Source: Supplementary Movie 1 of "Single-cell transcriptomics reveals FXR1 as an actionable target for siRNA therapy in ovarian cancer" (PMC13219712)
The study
The authors design siRNAs against FXR1, an RNA-binding protein gene amplified in ovarian cancer, and compare the native (unmodified) form with a locked nucleic acid (LNA) form in cultured cells, 3D spheroids and mice.

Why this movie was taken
It belongs to the spheroid uptake test. Human OVCAR8 ovarian cancer cells carrying GFP (green) were grown as a 3D spheroid in extracellular matrix in an ultra-low attachment plate and given siRNA labelled with Texas Red (red). This movie is the native siFXR1 condition; a companion movie shows the LNA form. It is a single panel with the two colours merged on black, one spheroid in view. No clock, label or scale bar is visible in the first and last frames. The paper does not state the frame interval, nor whether the 35 frames are time points or successive focal planes; this is unsure.

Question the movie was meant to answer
How much of the labelled native siRNA is taken up by the tumour spheroid, and where is it seen?

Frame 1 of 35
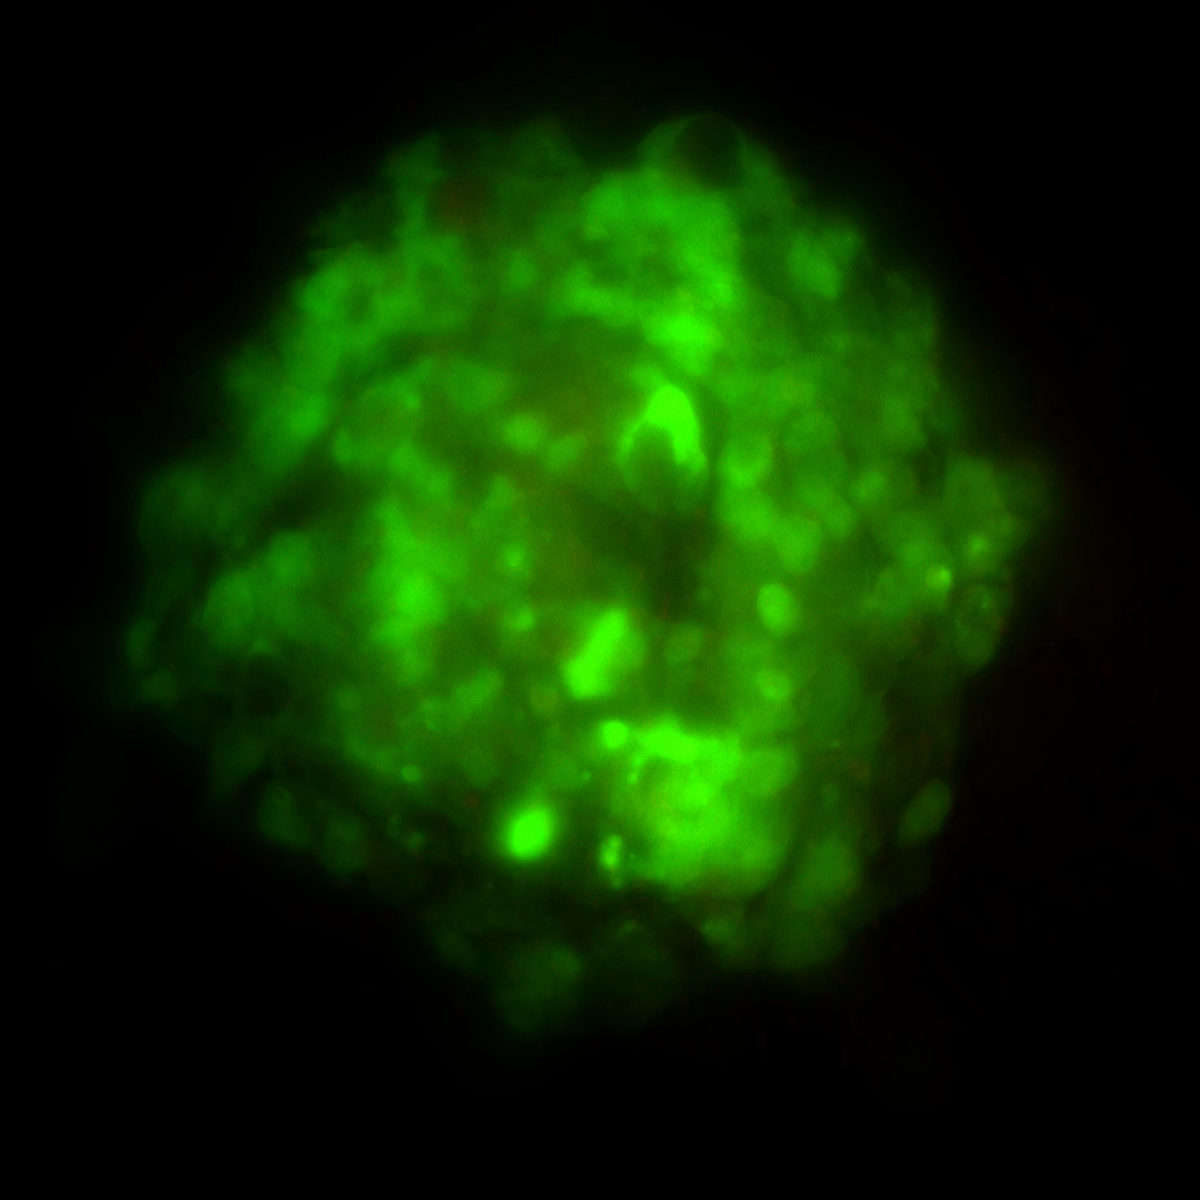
OVCAR8 ovarian cancer cells have packed into a multicellular spheroid, a small stand-in for a tumour nodule, and GFP in their cytoplasm marks where the cells are. An siRNA has to pass through matrix and the narrow spaces between cells, enter by endocytosis or with a carrier, then escape endosomes and load into Argonaute before it can cut FXR1 mRNA. Unmodified RNA is also exposed to nucleases on the way. Texas Red tests the delivery steps: it reports where the label goes, not whether the strand is intact or silencing its target.

Here the spheroid is cohesive but uneven, with rounded cells bulging from its margin and GFP varying strongly from cell to cell, probably through differences in expression, cell health and depth. One bright cell has its cytoplasm pushed into a crescent around a dim round space, probably a large vacuole, and a GFP-poor gap beside it could be a cavity, unlabelled or dying cells, or tissue out of focus.

Texas Red is barely detectable: a faint haze in the interior, a weak patch near one edge and a few tiny specks, with no clearly loaded cells. Little native siRNA is therefore evident here, although strong GFP in the merge could mask weak label, and the haze may include out-of-focus signal or bleed-through.

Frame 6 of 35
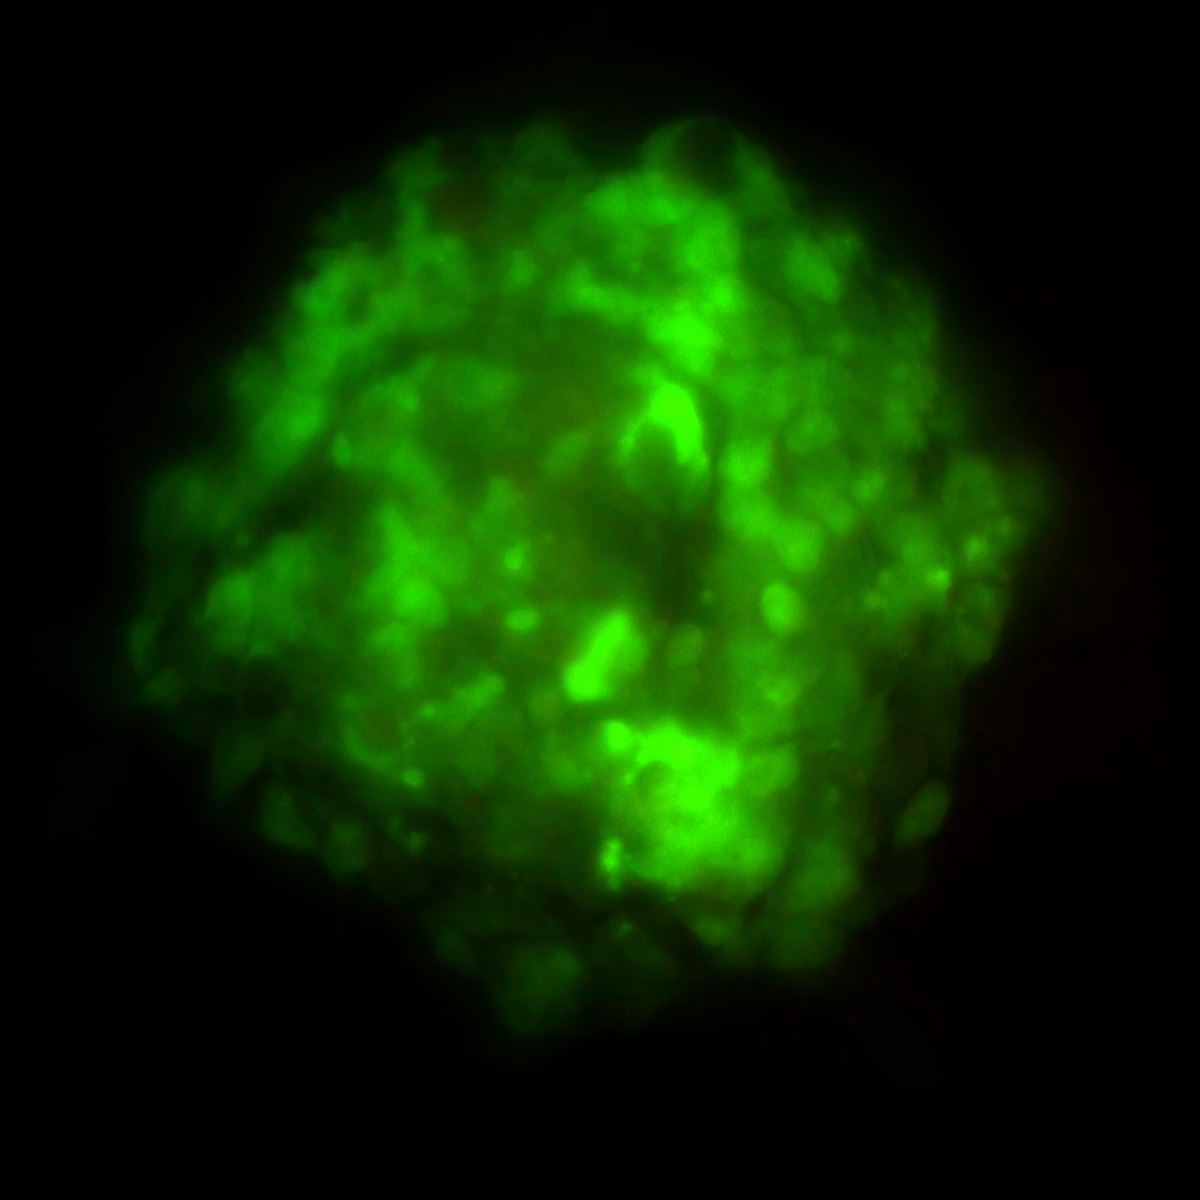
Two rounded GFP-positive bodies are lost together between frames 3 and 4: a very bright cell near the lower margin and a smaller, dimmer one in the interior. Both hold their place and brightness until then, while their neighbours stay put and equally sharp. The marginal cell leaves a faint smudge with one small GFP-positive remnant, which fades over the next two or three frames. Residue at the original site favours membrane rupture and escape of soluble GFP over a whole cell floating away, although detachment leaving a fragment is possible. In other dying cells, membrane perforation lets macromolecules leak in a size-dependent way (PMC8720079). Nothing here links the losses to FXR1 silencing.

Such single-step losses favour time points over focal planes, since a bright cell going out of focus would leave a broad glow that fades gradually. The other cells stay cohesive, and the vacuole-like cell and adjoining GFP-poor gap persist.

Texas Red remains a faint haze with a weak patch near the margin, and no cells visibly load with label. Detectable native siRNA uptake has therefore not risen over this interval.

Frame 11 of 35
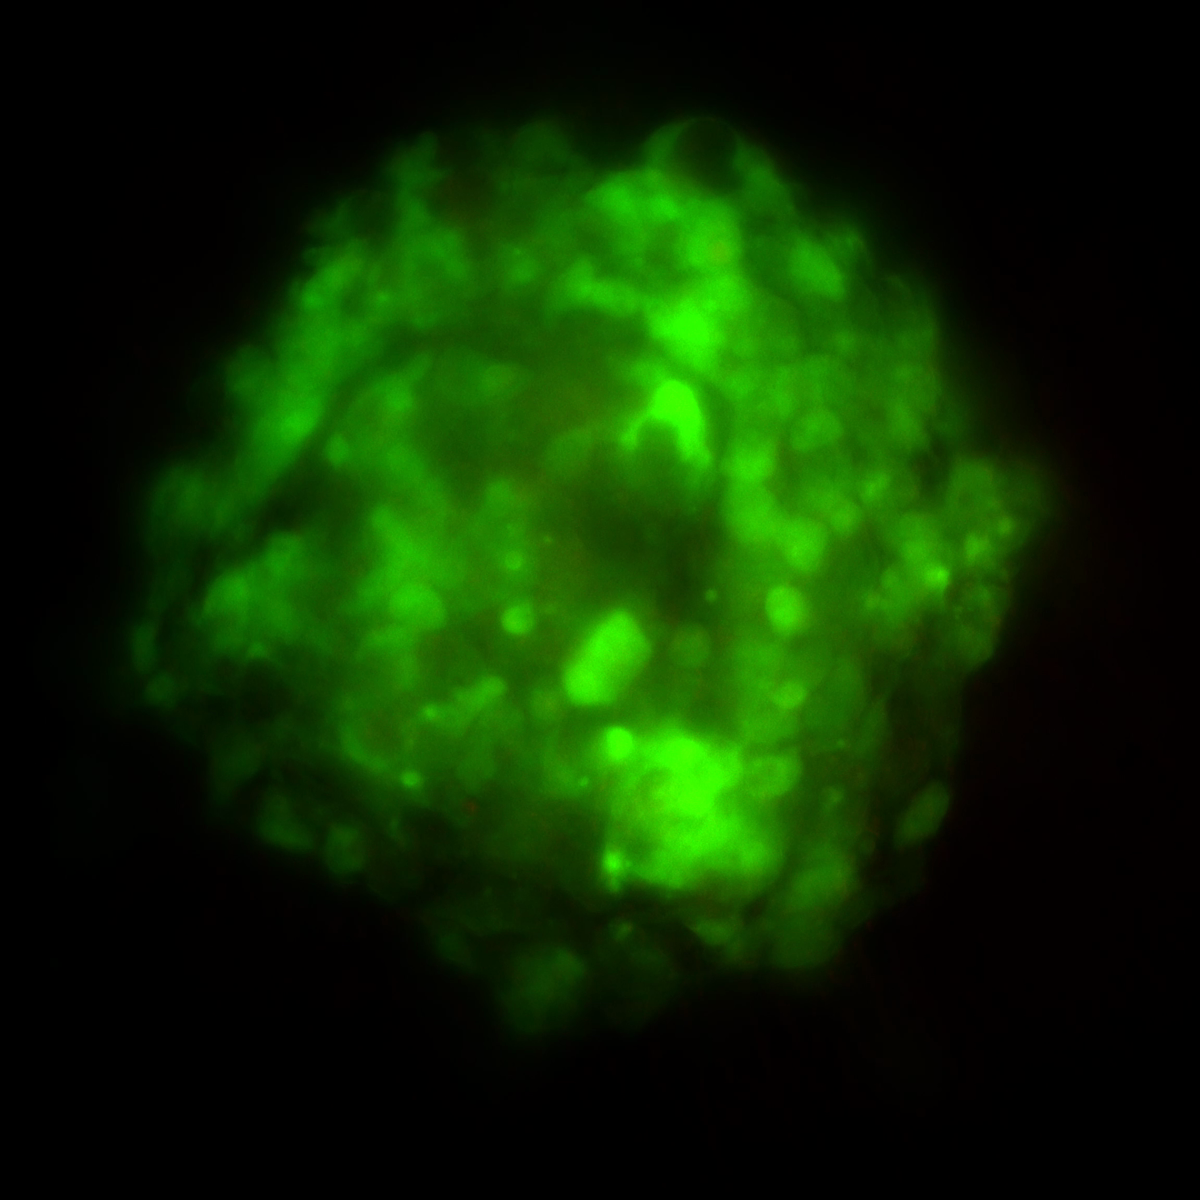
The vacuole-like cell loses the thin rim of GFP that closed its lower side: it fades gradually from about frame 8, leaving a bright horseshoe of cytoplasm open toward the GFP-poor gap. The vacuole wall could have thinned or opened. Other separated cells change just as smoothly, as the elongated bright cell below broadens and one small GFP body becomes ring-like, so a slowly drifting focus probably contributes.

Drift does not explain two further single-step losses: one of a pair of bright bodies on the edge of the lower GFP-rich mass goes between frames 6 and 7, and a small bright body inside a cell near the lower margin goes between frames 7 and 8. Their immediate neighbours stay. Scattered, abrupt losses fit fragments or dying cells rupturing one by one during a time series.

A Texas Red spot appears in the bright upper cell mass at frame 8 and peaks at frames 10 to 11 without a matching gain in GFP, so it is probably label rather than bleed-through. A weaker speck near the lower margin also stands out. Either could be endosomes holding siRNA or label stuck between cells. The general haze has not strengthened and no cell fills, so detectable native siRNA stays sparse.

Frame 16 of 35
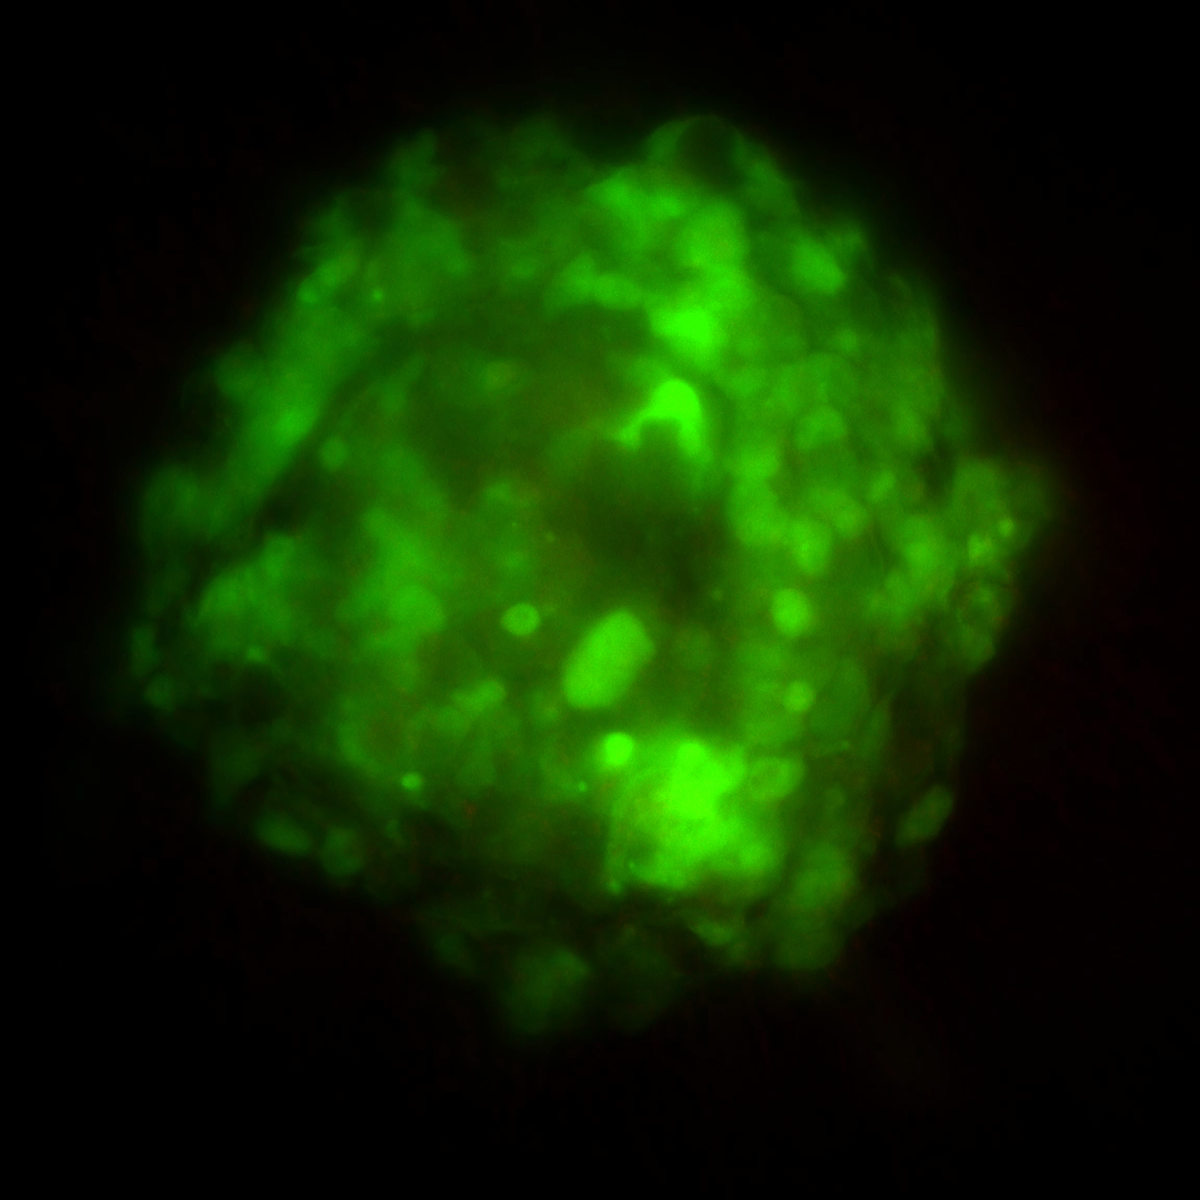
Individual GFP-positive bodies keep disappearing from an otherwise cohesive spheroid. A small bright spot in the lower interior goes between frames 11 and 12; the remaining bright body on the edge of the lower GFP-rich mass goes between frames 14 and 15, after holding its brightness; and a bright cell or fragment in the flank lobe fades over frames 14 to 16. Sudden losses at unconnected sites, with no comparable bodies appearing, fit leakage or rupture of dying cells better than a change of focal depth. Slow focus drift still accompanies them: rounded cells beside the gap sharpen, cells on the opposite flank blur, and the small GFP body near the elongated cell resolves into a ring. The widening arms of the horseshoe cell could belong to either process.

Texas Red now begins to rise, by about a sixth across the spheroid and more strongly in its outer rim, while GFP falls slightly; the surroundings also brighten. GFP bleed-through cannot account for that. Label arriving from the medium or matrix would brighten the rim first, though a rising background contributes. The upper-mass spot fades to about half its peak contrast and the speck near the lower margin persists. No cell loads visibly.

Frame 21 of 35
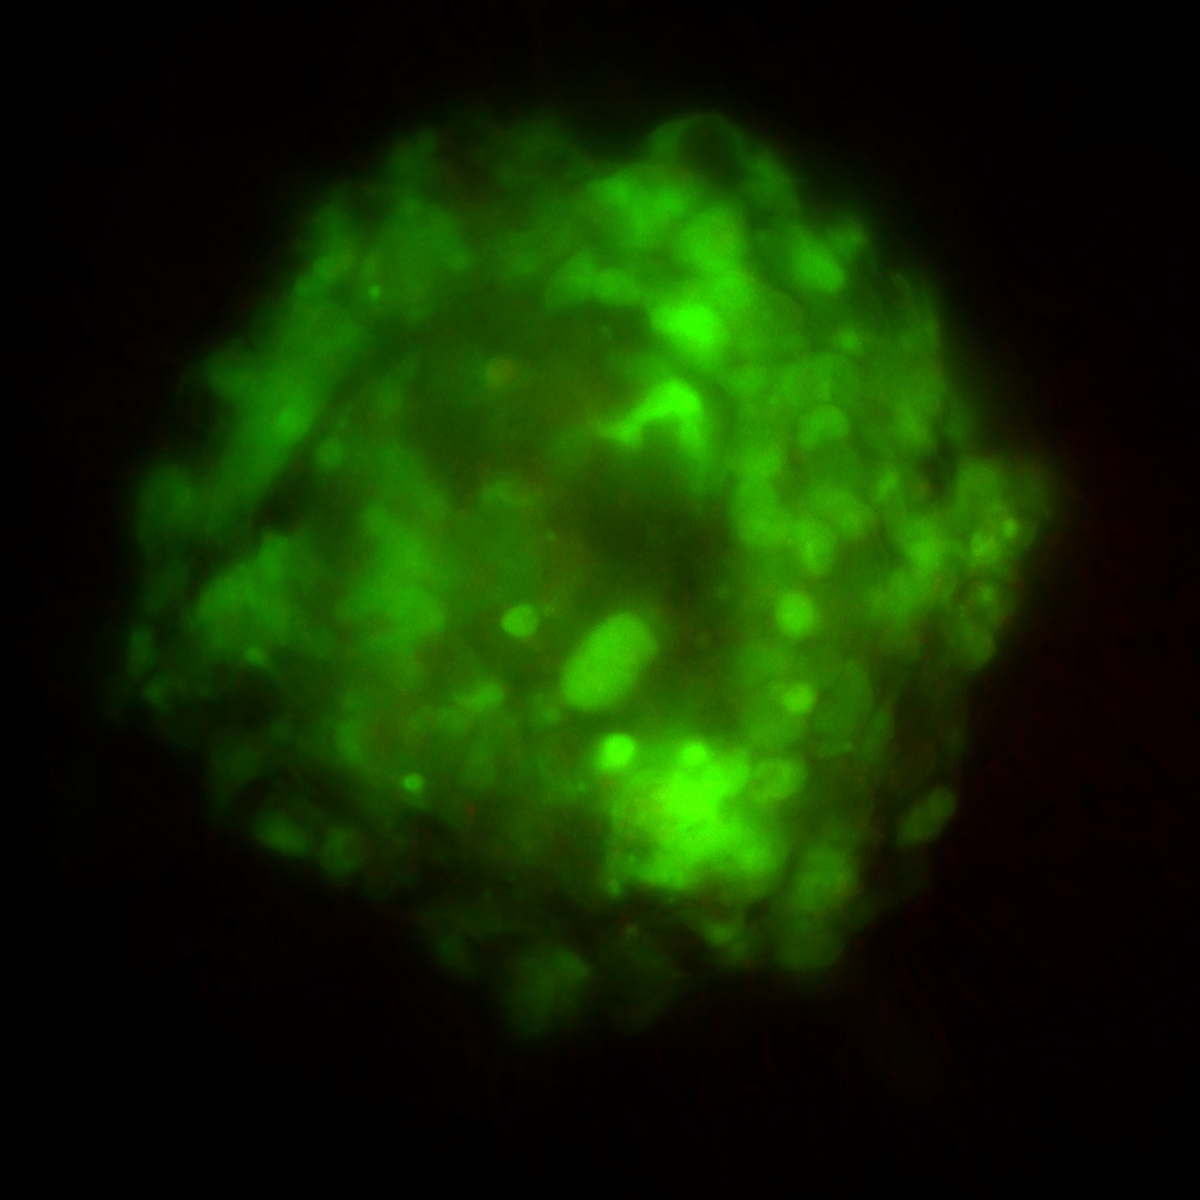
A dim rounded cell beside the elongated one, at the edge of the GFP-poor gap, loses its GFP in one step between frames 16 and 17. It leaves a dark round site holding a tiny GFP-positive remnant, as expected if soluble GFP escaped while a fragment or condensed core stayed behind. Rupture is probable but not proven without a membrane or viability dye. The loss also shows how cell death could enlarge a GFP-poor region.

The horseshoe-shaped cell changes gradually instead: its arm toward the interior lengthens into a tapering point and the opposite arm dims, so the presumed vacuole becomes a shallow bay. A collapsing vacuole, a protruding cell or slow focus drift could each do this. The spheroid remains cohesive and its visible structures move outward very slightly, by less than one percent of their distance from the centre, as in slow flattening or spreading, though a focus change could contribute.

A small body in the dim upper interior becomes clearly tinted with Texas Red, its contrast nearly doubling while its GFP hardly changes. It could be a cell or fragment gaining siRNA, or dying material that binds dye, unless it is coming into focus. The weak haze rises a little further, mostly in the rim and flank lobe, and no other cell visibly loads.

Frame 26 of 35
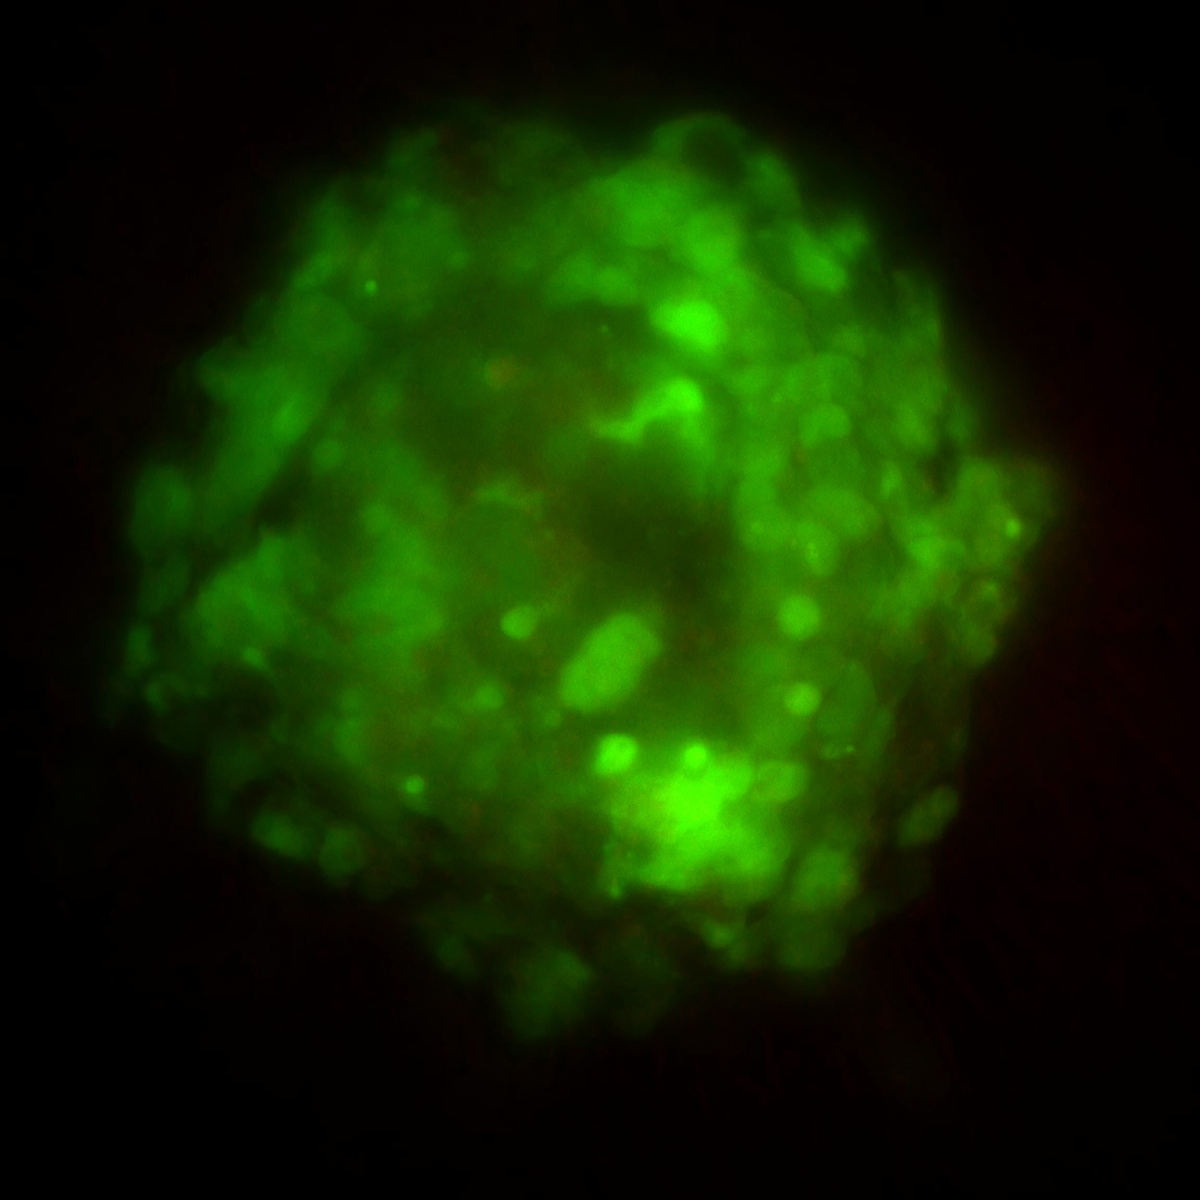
The spheroid stays cohesive, but GFP-positive bodies are still lost from it. In the flank lobe a bright rounded cell or fragment has gone by frame 25 while the compact bright body next to it stays; a dimmer part of the upper cell mass also drops in brightness between frames 23 and 24. The survival of the adjacent body argues against focus as the cause and fits one small cell or fragment leaking its GFP.

Other outlines change gradually together. The former horseshoe cell's inward arm narrows into a longer, wavy strand and its other arm fades, leaving almost no vacuole-like notch, while a thin GFP-positive strip sharpens in the dim interior, perhaps the edge of a flattened cell. The rounded cell capping the lower GFP-rich mass shows a less uniform interior. Slow focus drift probably explains much of this, though local remodelling of the arm is not excluded.

The Texas Red-tinted body persists in place; its label contrast rises slightly while its GFP falls, so its redder look is not only loss of GFP. That could be further accumulation or a shift in focus. The haze rises a little further, especially in the rim and flank lobe, without any other cell visibly loading: native siRNA remains sparse.

